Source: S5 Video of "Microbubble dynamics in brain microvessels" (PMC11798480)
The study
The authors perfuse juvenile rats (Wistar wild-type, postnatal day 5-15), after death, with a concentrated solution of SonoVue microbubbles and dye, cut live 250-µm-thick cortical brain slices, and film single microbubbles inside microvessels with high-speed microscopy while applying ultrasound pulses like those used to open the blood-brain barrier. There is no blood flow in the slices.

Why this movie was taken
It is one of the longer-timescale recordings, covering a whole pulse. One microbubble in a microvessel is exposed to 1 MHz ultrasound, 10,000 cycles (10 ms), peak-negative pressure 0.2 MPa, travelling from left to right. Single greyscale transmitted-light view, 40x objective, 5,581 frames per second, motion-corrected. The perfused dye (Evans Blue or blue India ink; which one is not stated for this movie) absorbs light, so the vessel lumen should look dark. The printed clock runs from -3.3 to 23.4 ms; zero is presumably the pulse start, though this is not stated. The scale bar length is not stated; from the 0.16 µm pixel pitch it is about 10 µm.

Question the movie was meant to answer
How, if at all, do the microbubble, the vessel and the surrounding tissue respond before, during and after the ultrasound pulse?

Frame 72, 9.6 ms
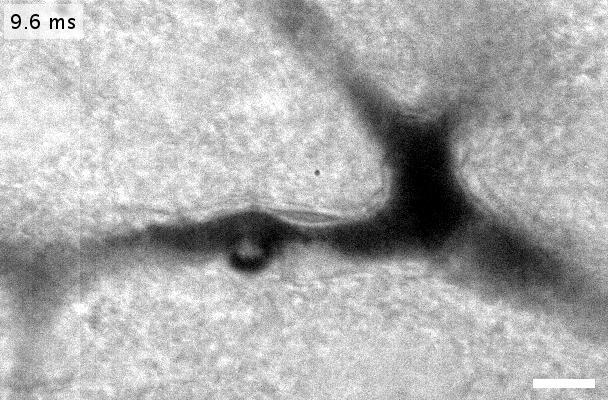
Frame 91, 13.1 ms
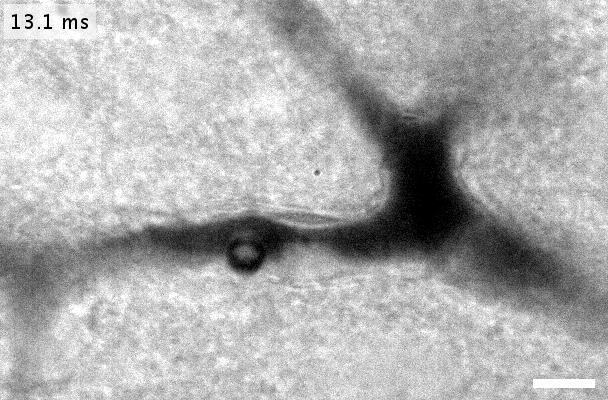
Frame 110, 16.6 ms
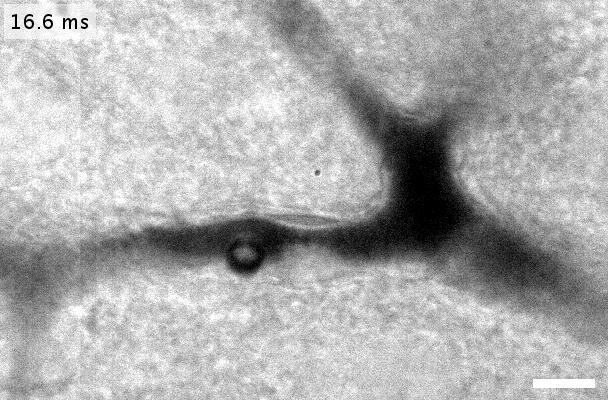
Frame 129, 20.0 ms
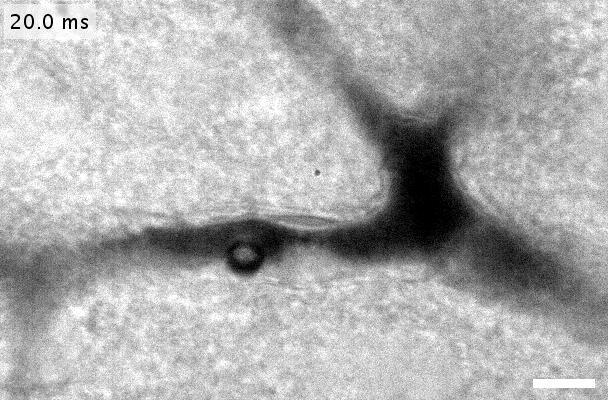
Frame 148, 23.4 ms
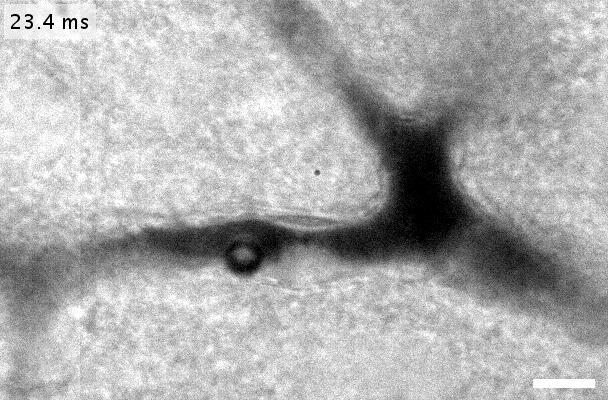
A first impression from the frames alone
Bubble stays in its pocket although tissue on both sides recoils. When the rim sharpens at about 10.4–10.6 ms, the opposite wall drops by about 0.5 µm within a millisecond, but the bubble keeps nearly all of its roughly 1.4 µm sideways displacement to the last frame. The elastic tissue therefore does not push it back. Possible reasons are shell adhesion, a small breach or separated layer, plastic deformation, or a fluid lock: dye that filled the lumen behind the bubble would have to drain along a narrow branch before the bubble could return. The last possibility would also help explain why the tent stays partly raised. These are inferences; the endothelium is not resolved.

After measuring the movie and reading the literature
Pushed bubble stays near brain vessel wall afterwards
In one recording, a microbubble pushed about 1.5 micrometres sideways in a brain microvessel by ultrasound was still about 1.4 micrometres away 13 ms after the pulse, and its small return tracked the tissue under it, so it is not shown to have been locked in place against a recoiling wall.

A microbubble in a dye-filled brain microvessel is pushed sideways, towards a pale strip on the lower wall, during a 10 ms ultrasound pulse. The first reader noted that it stays there although the tissue on both sides recoils, and concluded that elastic tissue does not push it back. This is one bubble in one movie; the wall is unlabelled, depth is not measured and recovery is followed for 13 ms.

The observation holds. After correction for drift of distant tissue, the bubble's lower edge is 1.54 µm from its start at the pulse end and 1.36 µm in the last frames, against noise of about 0.01 µm. The opposite wall falls 0.43 µm in about 0.7 ms, relaxes with a time constant near 4 ms, and ends 0.45 µm from its starting place.

The inference is weaker. After the pulse the bubble does move back, by 0.92 px, while tissue just under it moves back 0.78 px, and deeper tissue 0.56 and 0.43 px. Three control patches to the sides show no such return. The bubble moves with what lies beneath it. The large recoil is on the far wall, with dye between. Adhesion or a fluid lock is neither required nor excluded.

The simplest reading (about 50%) is that the bubble crossed the lumen edge and pale strip and came to rest at the lower wall. The authors' wall arrow lies beneath that strip, and they scored 0 of 17 bubbles at this pressure as extravasated. In S8 a small bubble in an open lumen also keeps its new position.

One result counts against this reading. Tissue a few pixels below the wall moved only 0.25–0.36 µm at peak in my tracking, but the topmost patches give 0.5–0.7 µm at poor correlation, and the paper's map shows about 1–1.5 µm there. If the map is right, the wall was strongly indented and local yielding or a partial breach (about 30%) gains weight. The pattern there is too altered to measure what remained. The size of the fast step at pulse end also depends on method: 0.53 px by template, 0.2 px by edge.

The source paper maps this bubble's peak deformation but not its recovery. The group's hydrogel study, the nearest paper, describes release at pulse end and small offsets, with ordinary reasons for them. What is left as new is a mostly retained shift in brain tissue, in one bubble. Longer recording with a labelled wall would separate slow return from lasting deformation.

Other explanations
1. Slow viscoelastic or poroelastic recovery, unfinished at 13 ms (about 60% as contributor; overlaps the main reading). For: shared slow tail in bubble, tissue under it and far wall. Against as sole cause: fits level off at 8.5 and −2.7 px, though 13 ms cannot exclude a slower phase.
2. Wall yielding, layer separation or partial breach (about 30%). For: the paper's 1–1.5 µm zone under the bubble, loss of the bright dashes there (correlation about 0.35), residual tissue displacement. Against: 0 of 17 bubbles at 0.2 MPa were scored as extravasated, and no dye spread is visible, though the paper says leakage is hard to see without blood pressure.
3. Shell adhesion (about 10%): untested; moving with the tissue beneath neither requires nor excludes it.
4. Dye fluid lock (about 10% for the bubble, about 30% for the remaining tent). For: dye-dark space behind the bubble and a tent still raised. Against: a third of the tent goes in about 0.7 ms, partly loss of time-averaged bubble expansion. Not separable here.
5. Drift or blur artefact (under 5%): 8.5 px against 0.06 px noise.

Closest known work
PMC7605868 (opened by keyword), same group: single microbubbles pushed for 10 ms at 1 MHz into hydrogel channel walls. Same: indentation, release at pulse end, and often a small initial–final offset, attributed to the bubble not quite touching the wall beforehand, movement along the curved wall, or slight plastic deformation. Bubbles that did not return to the channel were excluded as gel disruption. Different: hydrogel, 0.6–1.0 MPa, almost all bubbles back near start in 1–2 ms. Left as new: one bubble in brain tissue at 0.2 MPa that keeps 88% of a sideways shift for 13 ms.
PMC10945333 (opened by keyword): chorioallantoic membrane in vivo, 0.5–3.5 MPa; wall deformation and extravasation. The passages read give no post-pulse resting position of a non-extravasated bubble.
PMC11798480 (source, opened): peak deformation only for this bubble.
PMC13264341 (not opened; abstract opening only): 'frozen' bubbles in channels during ultrasound.

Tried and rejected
Raw-frame positions rejected: 14 px includes 5.7 px of drift. Circle fits abandoned: crash, radius limit hit on pre-pulse frames, failure; replaced by threshold edge plus post-pulse template. Patch on the bright dashes lost correlation and was dropped. My earlier single value of 0.37 µm for tissue under the bubble was too coarse: small patches nearer the wall give 0.5–0.7 µm at low correlation, and the paper's map gives more. S6 background tracking failed for frames 50–90, so S6 is by eye. Speck tracking picked the wrong dark pixel. Searches found no post-pulse resting position in tissue beyond the papers listed.

